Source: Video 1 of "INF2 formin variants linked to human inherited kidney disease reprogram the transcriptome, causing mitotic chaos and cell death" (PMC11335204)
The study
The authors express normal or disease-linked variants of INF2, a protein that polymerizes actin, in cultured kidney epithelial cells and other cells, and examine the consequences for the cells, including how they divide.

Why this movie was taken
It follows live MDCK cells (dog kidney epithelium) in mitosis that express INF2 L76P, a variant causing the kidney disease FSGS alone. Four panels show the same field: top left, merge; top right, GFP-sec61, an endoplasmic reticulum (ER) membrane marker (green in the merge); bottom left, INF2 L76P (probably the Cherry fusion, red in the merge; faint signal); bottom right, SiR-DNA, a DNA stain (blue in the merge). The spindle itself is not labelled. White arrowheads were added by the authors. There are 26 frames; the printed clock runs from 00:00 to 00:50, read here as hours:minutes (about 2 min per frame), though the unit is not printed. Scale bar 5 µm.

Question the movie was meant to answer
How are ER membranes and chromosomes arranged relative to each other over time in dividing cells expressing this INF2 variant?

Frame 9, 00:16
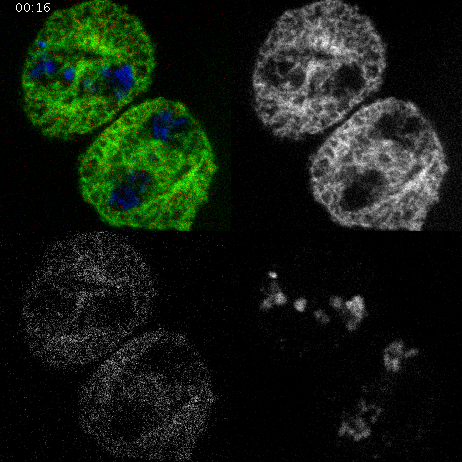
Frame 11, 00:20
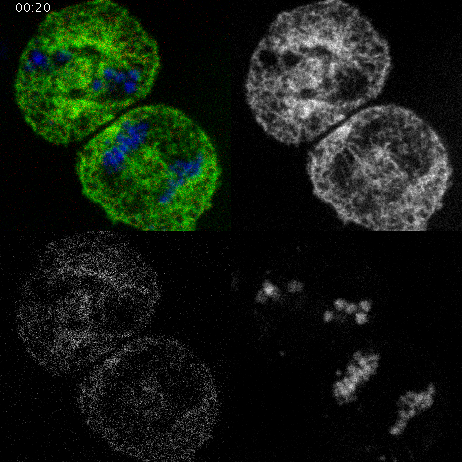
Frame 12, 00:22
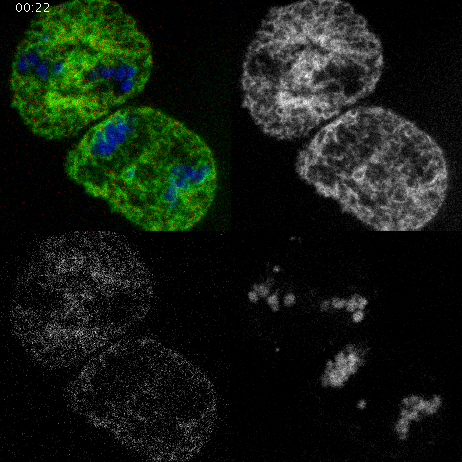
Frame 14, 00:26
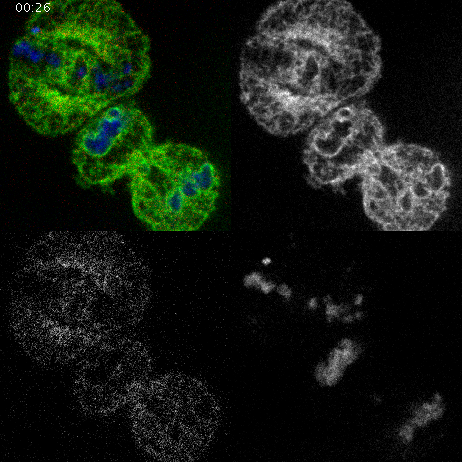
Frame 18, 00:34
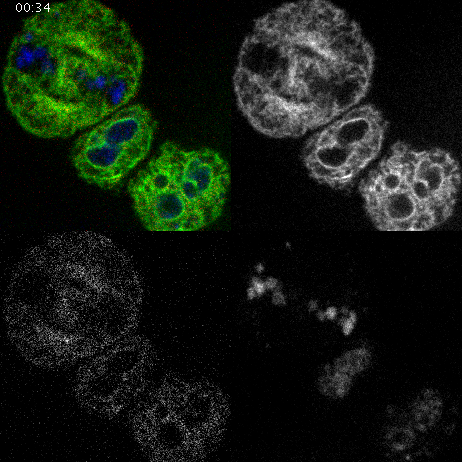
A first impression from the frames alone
Narrow ER-free slits flank the invading ER in the delayed cell and persist for about half an hour. Seen: from about 00:16, long, slightly curved, sec61-poor slits lie roughly parallel to the chromosome band, between the central ER mass and the bright ER on the presumed polar sides. One or both can be followed in many frames to about 00:46, although the central ER and chromosome pocket change from frame to frame. Most of their length has no DNA signal. By 00:50 they are largely replaced by strands crossing the band. The lower cell shows a shorter slit beside a straight ER band at 00:16. The notes do not explain these slits. Inference: something unlabelled and long-lived excludes ER there, such as microtubule bundles, an actin cable (INF2 assembles actin) or a displaced spindle remnant. The central ER would then be walled off rather than continuous with the peripheral ER. The slits may simply be the edges of the shrunken clear zone.

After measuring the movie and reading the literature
Thin ER-free slits flank ER inside faulty spindle
In one kidney cell stuck in a faulty division, two thin curved gaps without much ER membrane stay for about half an hour on either side of ER that has entered the spindle area; what fills them was not labelled, and they may be the last unfilled rim of the spindle's membrane-free zone.

The tests that would settle the cause - labelled microtubules with ER in 3D, and normal-INF2 cells held equally long in division - cannot be run on these movies. What follows describes one cell; the mechanism is inferred.

While a cell divides, its endoplasmic reticulum (ER) is kept out of the spindle. In cells making disease-linked INF2 the authors report that ER enters this space. The question was whether thin ER-free slits border the invading ER in the delayed upper cell.

They do, in 1 of the 2 cells in the movie. A filter that demands a dark line with brighter ER on both sides has a peak on the upper slit in 16 of 16 frames and on the lower in 14 of 14. Some scores are barely above the cell's own top 1%, and single lines elsewhere in earlier frames score as high; what stands out is a pair that keeps its place. Inside, sec61 falls to about 40% of the flanks, L76P falls equally and DNA is absent. The slits lie about 6 µm apart and roughly parallel to the chromosome band, with a median difference of 6-7 degrees but up to 25 in single frames. Rotation of the whole cell would also explain their turning together.

By eye, the slits arise at the long edges of the former clear zone as central ER widens. My preferred reading, about even odds, is a last rim of the exclusion zone under the polar ER. Microtubules there are a guess; ordinary spindle fibres would cross the band. An empty gap between ER stacks is the main rival. Image detail dips at frames 7-8, just before the slits appear, so a change of plane may contribute.

An actin cable is disfavoured but not excluded. In another L76P cell (Video 2) a weaker slit has actin below or equal to its flanks in two frames and slightly above in one (8.0 against 6.5), where the cortex reads about 50. The authors say F-actin does not invade. That the central ER is sealed off is untested.

The lasting pair repeats in 0 of 4 other movies; Video 2 offers one weak single slit, and the lower cell brief lines. The wt movie lacks both sec61 and a delay.

Fig. 4G prints this cell with arrowheads ending at or beside the upper slit, and its schematic shows ER-free slivers, though pole to pole. The passages I read do not describe the slits. The exclusion zone itself is well known (PMC9066052). What remains new is small: one cell with a lasting pair of ER-poor slits along its chromosome band.

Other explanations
(1) Passive gap between two stacked ER systems, nothing filling it: about 28%. For: about 40% residual sec61 and near-resolution width. Against: 26-30 min persistence while nearby pockets change. (2) Microtubule bundle linking extra poles side by side: about 10%. For: curved shape, multipolar spindles reported. Against: no tubulin label here. (3) F-actin cable: about 4%. Evidence is mixed and indirect, from one weak slit in a different cell: SiR-actin line/flank 2.3/4.8 (frame 16), 6.2/6.5 (frame 19), but 8.0/6.5 (frame 20), a small excess of 1.5 grey levels; the largest excess over 126 dark lines in all frames is 3.8; cortex about 50. No cable comparable with cortex is seen, and the authors state F-actin does not invade; sparse filaments are not excluded. (4) Focus/z shift or chance gaps: about 8%. For: single plane, loss of detail at frames 7-8, cell outline and pattern change around frames 7-10. Against: paired, ordered, present in 14-16 frames after detail recovers. The claim that central ER is walled off is untested and unsupported: slits end within the plane, and the earlier central strand joins polar ER (frames 7-8).

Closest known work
PMC11335204 (source, opened): same cell printed, ER invasion reported; slits not described. Nearest other: PMC9066052 (passages opened): ER densely packed outside a membrane-free spindle exclusion zone in RPE-1/HeLa cells, 3-4 endomembrane layers around misaligned chromosomes. Same: sharp membrane border around the spindle, layered ER. Differs: ER stays outside the zone; no slits left by invading ER in the passages read. What is left as new: one cell showing a lasting pair of ER-poor slits along the chromosome band on both sides of invading ER. PMC12495482 (not opened, abstract only): ER forced into the C. elegans meiotic spindle widens it. PMC9671068 (not opened, abstract only): polar ER supports spindle size in Drosophila embryos.

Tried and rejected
First line filter with a low threshold marked ER mesh everywhere; discarded. First Video 2 mask failed and gave no data; redone. DNA in the slits rejected. Actin cable disfavoured, not excluded: one weak slit in another cell, with a 1.5 grey-level excess in one frame. Frozen frames not found; a focus shift at frames 7-8 remains possible. Not done: measured clear-zone height against slit spacing, random-track null, tubulin, z-stack, connectivity, wt delayed control.

